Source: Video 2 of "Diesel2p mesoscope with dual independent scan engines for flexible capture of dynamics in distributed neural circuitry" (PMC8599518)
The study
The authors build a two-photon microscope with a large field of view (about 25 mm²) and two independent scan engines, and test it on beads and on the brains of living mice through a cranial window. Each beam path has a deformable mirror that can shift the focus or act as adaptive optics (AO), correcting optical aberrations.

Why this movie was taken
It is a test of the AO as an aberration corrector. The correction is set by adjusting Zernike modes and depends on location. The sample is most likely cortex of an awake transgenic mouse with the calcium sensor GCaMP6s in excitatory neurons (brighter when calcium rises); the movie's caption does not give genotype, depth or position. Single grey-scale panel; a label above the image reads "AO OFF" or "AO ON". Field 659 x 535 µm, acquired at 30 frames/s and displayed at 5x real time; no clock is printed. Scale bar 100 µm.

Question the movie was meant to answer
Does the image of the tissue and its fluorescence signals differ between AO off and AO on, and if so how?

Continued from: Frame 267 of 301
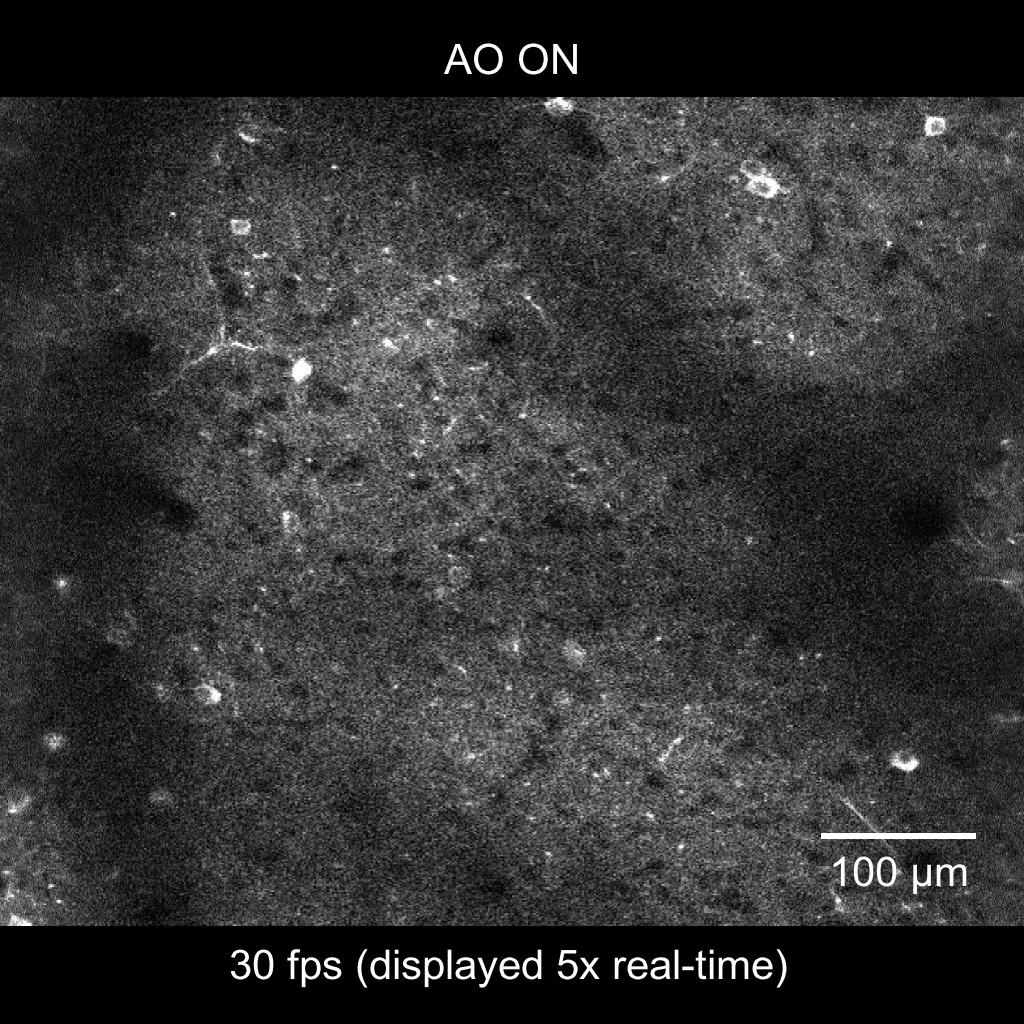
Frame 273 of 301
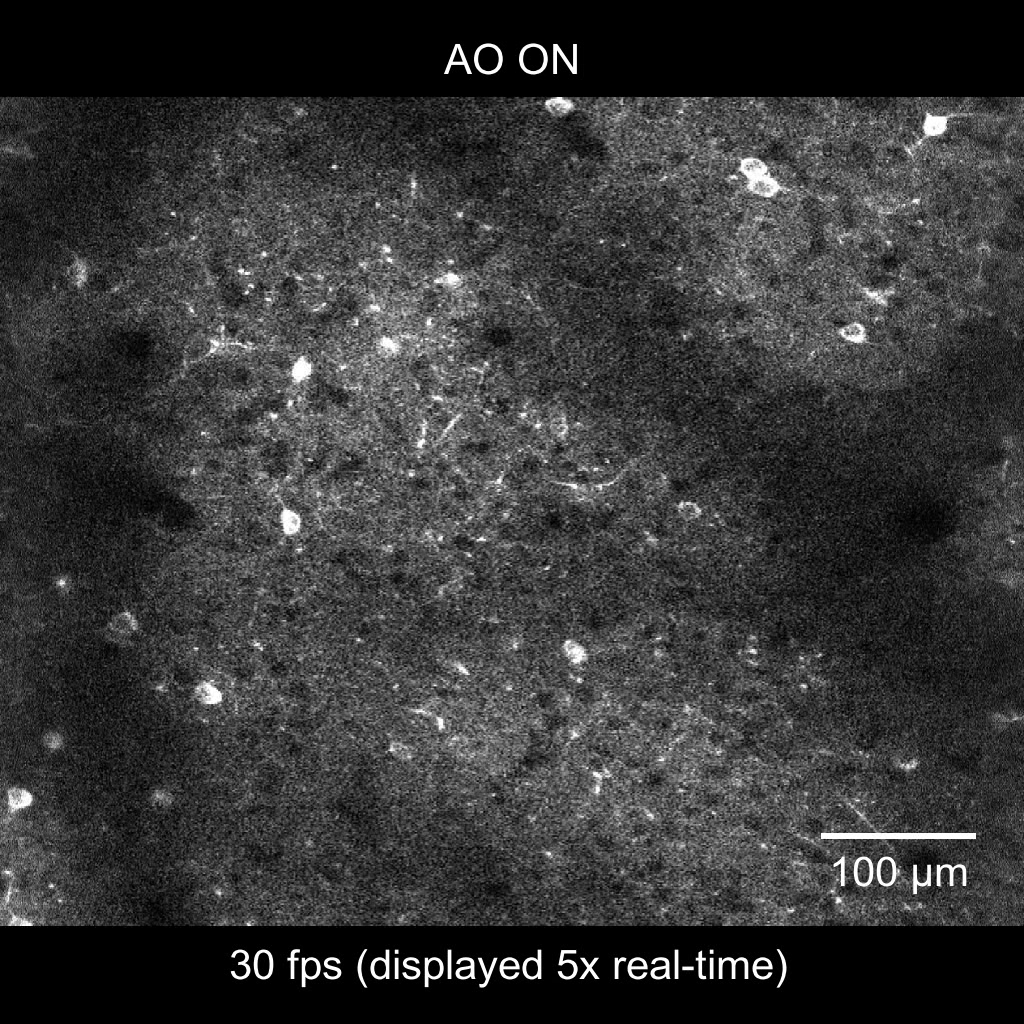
The second wave grows into the broadest recruitment so far, with about twice as many cells and processes bright together as at its start, while a few of its first members fade. A soma about 100 µm from the left-central cell brightens first, from a faint patch to a strong ring in about half a second (if playback is 30 frames/s), with a short process appearing at its edge. One of two touching somata in the upper-right patch catches up with its neighbour, then another soma in that patch and the lower-centre cell light. Meanwhile the upper-left ring and lower-right soma dim. Such staggered rises suggest that shared drive reaches cells at different times, or that their spike trains build at different rates.

The corner cell's rim fills in, probably from display saturation as its calcium climbs rather than sensor entering the nucleus. Thin processes now meet that soma, so they are probably its own dendrites. The branched left-central process dims by less than half and then partly recovers while the nearby soma stays near saturation; faster dendritic clearance could explain that much, so it says little about whose process it is. A curved central process lights separately, and dark gaps hold their places, so a focal shift explains little.

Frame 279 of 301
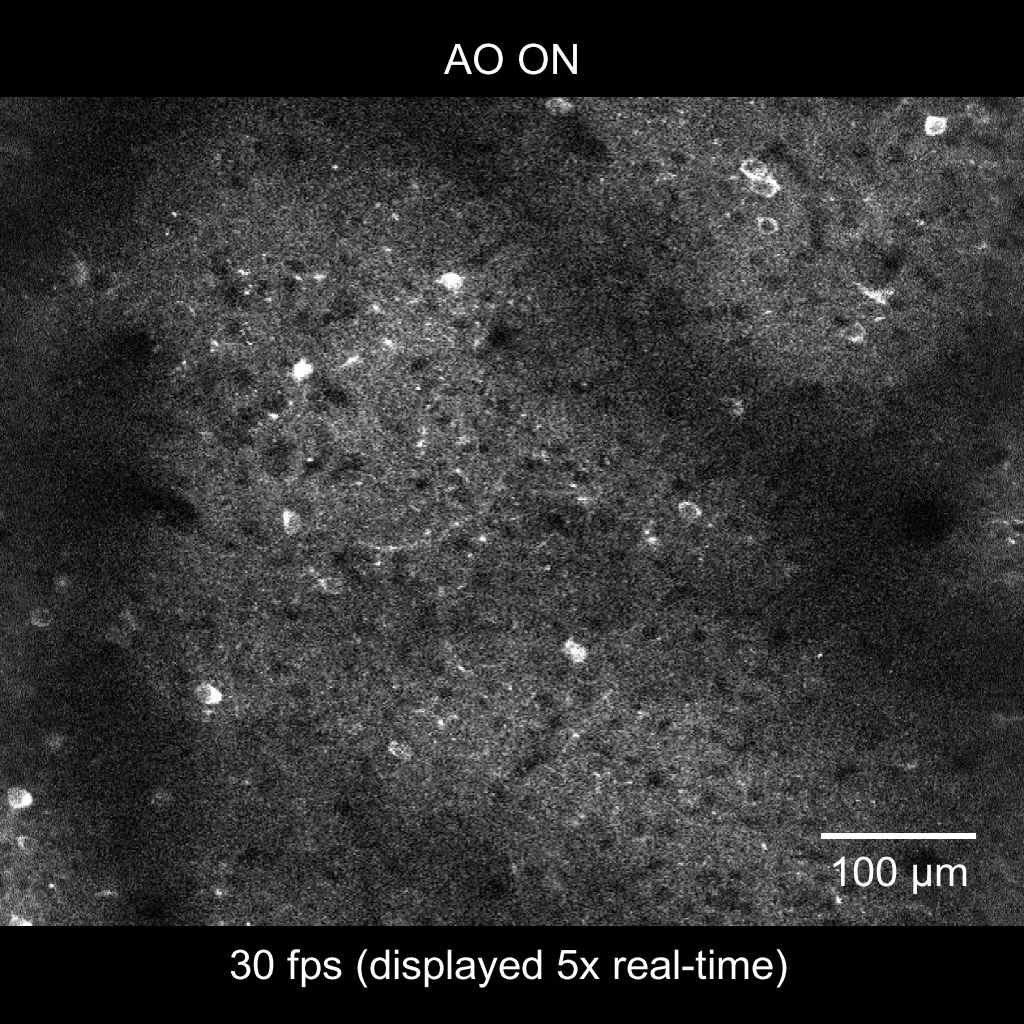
The second recruitment wave is ending: most of its neurons have stopped firing, or nearly so, and are clearing calcium, while a few others begin their own bouts. Over about a second (if playback is 30 frames/s), the soma about 100 µm from the left-central cell, the top-edge soma and the touching pair all dim. Straight and curved processes in the central neuropil go faster, some within half a second.

The corner cell loses its visible processes and its centre darkens again, supporting saturation rather than sensor entering the nucleus.

Meanwhile a soma in the upper-central neuropil climbs to full brightness within half a second and stays there, and a thin arc roughly 90 µm long lights below the centre, probably one dendrite or axon. Rings appear about 25 µm below the touching pair and in the lower left-central neuropil, both in the latest sample, fast enough for GCaMP6s after a burst.

The left-central soma stays bright, so it probably keeps spiking. Dark gaps mostly hold their places, so this is mainly turnover of active cells, not loss of correction.

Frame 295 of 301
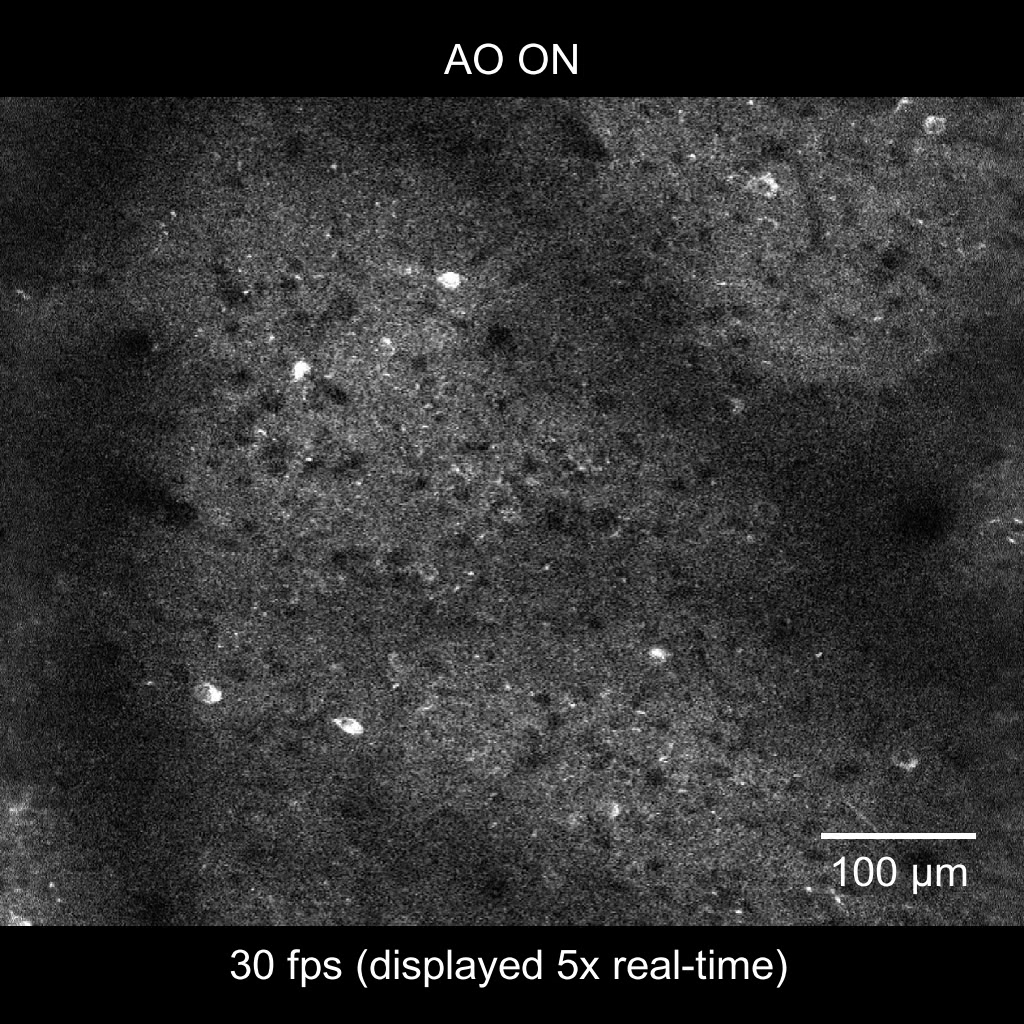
The second wave gives way to a sparser pattern in which individual neurons fire at their own times. Over about 2.7 seconds (if playback is 30 frames/s), the lower-centre soma clears its calcium in roughly a second, as does the ring below the touching pair. The thin arc is gone within half a second, as expected for a small process.

An elongated soma in the lower-left neuropil goes from undetectable to very bright within half a second and holds for two seconds, so it probably keeps spiking; its nucleus shows again as it starts to dim. The upper-central soma dims only part of the way over about a second and then flares back to full brightness, suggesting a second burst before the first had cleared. The corner cell does the same more weakly, and one of the touching pair re-brightens at about the same time. At the end, a soma about 50 µm from the lower-centre cell lights while the corner cell fades.

The left-central soma stays bright throughout. Dark gaps remain clear and in place, so AO still resolves resting tissue while activity changes independently.

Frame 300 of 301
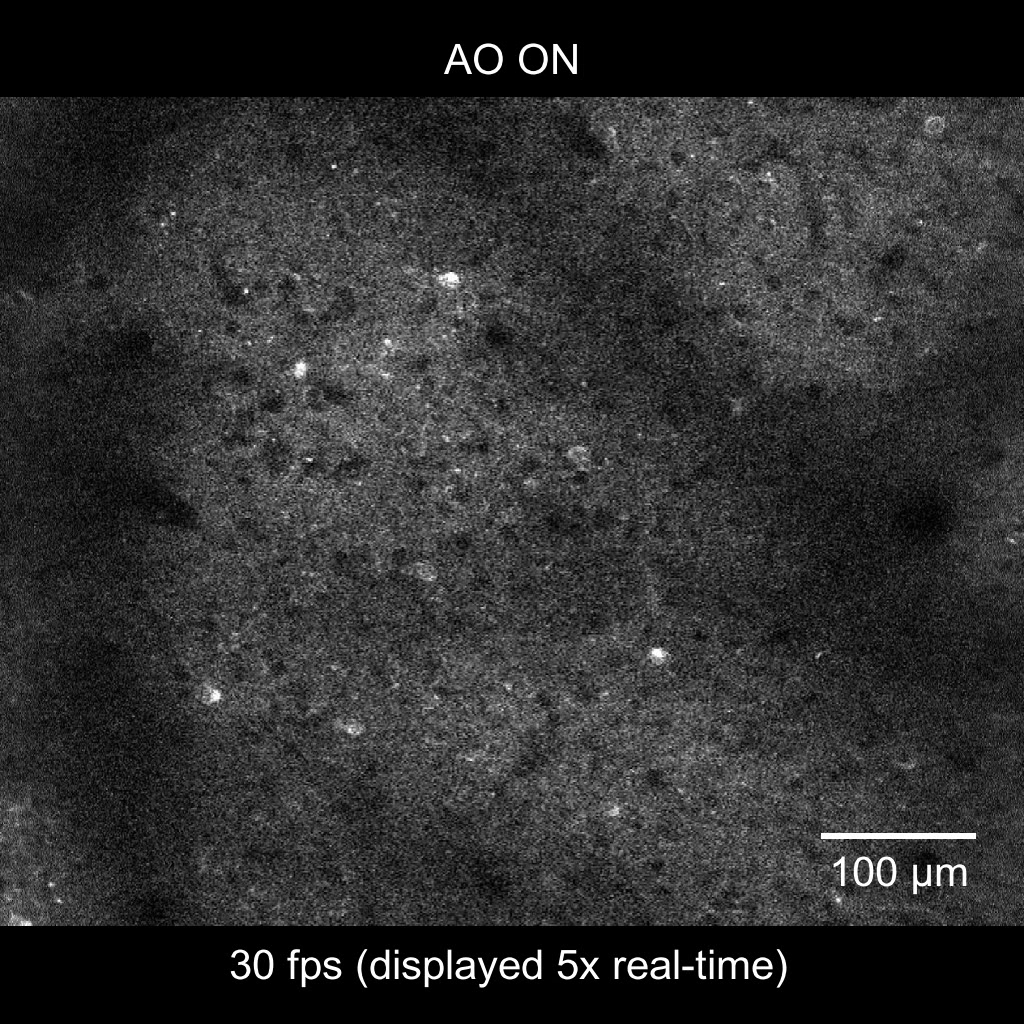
The neurons carry on with their own separate bouts, and at the very end the fine detail around them weakens, probably because the correction is starting to be removed again. Over about 0.8 s (if playback is 30 frames/s), the elongated lower-left soma clears its calcium steadily and one of the touching pair loses its glow within about half a second. A ring-shaped soma in the central neuropil brightens over about a third of a second and then starts to fade, suggesting a short burst. Another ring rises farther up in the last two samples.

In the last sample, the neuropil haze drops by a few per cent and puncta and small dark gaps lose contrast together, most clearly in the lower-central neuropil, under a label still reading "AO ON". That resembles frame 152 and is too widespread for calcium decay. A soft streak above the bright lower-central soma and a clearer dark streak, perhaps a capillary, suggest a slight plane shift too. The brightest somata remain detectable, so AO again matters most for fine structure.

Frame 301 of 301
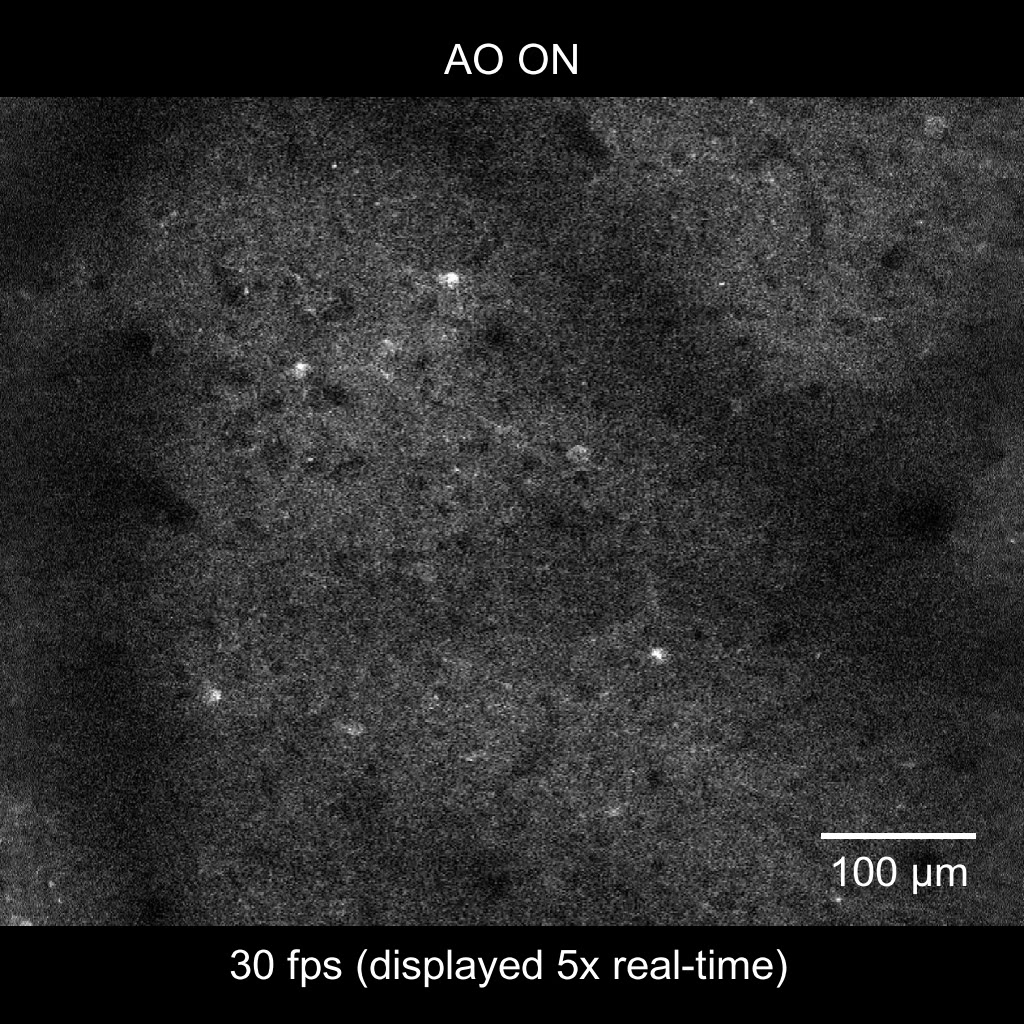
The cortical neurons probably hold similar calcium levels while their fine structure blurs further, repeating the stepwise loss at frames 152 and 153. In about a sixth of a second (if playback is 30 frames/s), the neuropil haze loses nearly a tenth of its signal, and puncta and small dark gaps fade across the central and lower neuropil. The corner cell's rim softens into a dim, filled patch. Display saturation cannot explain this filling, because the cell is not bright; out-of-focus signal spilling over its nucleus fits better. The correction is therefore probably being removed, although the label still reads "AO ON".

The central ring nearly vanishes and the elongated lower-left soma dims, where calcium clearance may add to the blur. A thin process emerging in the central neuropil and a streak lengthening in the lower-central neuropil suggest a slight plane shift, though calcium entry is possible.

The lower-centre and left-central somata dim too but remain easy to see. Across the movie, AO brightens the neuropil and resolves rims, processes and resting cells; strong somatic transients survive without it, and its effect on their size remains unmeasured because firing varies.

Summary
The tissue is probably mouse cortex in which excitatory neurons carry GCaMP6s. Spiking opens calcium channels, calcium brightens the sensor, and the glow fades over a second or so once firing stops. The movie covers about 50 s if playback is 30 frames/s.

With AO off (to about 13 s), neurons fired two widespread bouts (about 4 and 8 s), then fell nearly silent. As AO came on (frames 79–81), the neuropil brightened and resting cells and fine processes became distinct while no soma started a clear transient. Widespread firing returned at about 19 s, and two waves followed before 25 s. Detail and haze were lost at frames 152–154, yet cells kept firing through the second AO-off period, including a lull and a bout near 34 s. Detail returned at frames 229–231, during a smaller bout that had begun just before. Two more waves, about two and a half seconds apart, followed; the second peaked near 45.5 s (frame 273) as the broadest of the movie, and firing then became sparser and cell-specific. Detail blurred again at frames 300–301.

Dark vessel shadows stayed put throughout. Shared input or arousal might explain the waves.

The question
Largely answered for structure and resting signal, only partly for activity. With AO on, the central neuropil haze is about a quarter brighter, while a vessel shadow gains only a few per cent, so this is not a display change. Dark gaps, probably nuclei or resting cells, have about 1.7 times the contrast, and puncta, thin processes and somatic rims separate from the haze. The change takes about three samples at each completed switch, which fits blending of neighbouring samples around an abrupt change; it is too fast and widespread for calcium clearance. The first switch is the cleanest, because the tissue was quiet; the third is mixed with real calcium entry. The labels are not exact: the image changes a few samples before the label at the first two switches and after it at the third, and frame 301 is losing its correction under "AO ON". A small plane shift is not excluded.

Activity is less clear. Strong somatic transients survive without AO (frames 39, 206). When AO was removed, the dimmer soma in the vessel shadow lost over a third of its signal in two samples, much faster than it had been decaying, while the brightest soma hardly changed, partly because of saturation. Because firing varies, the average gain in transient size remains unmeasured here; in other work on GCaMP6s mouse cortex, AO improved functional calcium imaging at depth (PMC4490402).

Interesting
First, distant neurons repeatedly light within about a second of each other, between lulls, under both AO states. This could reflect arousal or shared input. I am fairly sure of the overlap and unsure of its cause. Recording pupil, running and whisking alongside, and testing correlations against shuffled traces, would help.

Second, the left-central soma lights at about frame 137, fades fully by about frame 166, relights at frame 202 and then never goes dark to the end, over 16 s, dimming and recovering several times. It looks filled while many active cells show rims, even when hardly any of it is saturated. The full fade argues against a permanently bright cell; renewed spike trains seem likeliest, with a cut missing the nucleus or sensor inside it explaining the filling. Z-stacks, a nuclear marker and cell-attached recording would separate these.

Third, a branched process near that soma lights at frames 46–48 and 113–115 while the soma is dark, yet rises with it near frames 137, 202, 228 and 262. In layer 5 cells, almost no distal dendritic events lack a somatic one, and dendritic signals decay faster than somatic ones (PMC6974354). So it more probably belongs to another cell recruited by the same waves, though a local dendritic event is possible. Sparse labelling with volumetric tracing and imaging would test this.

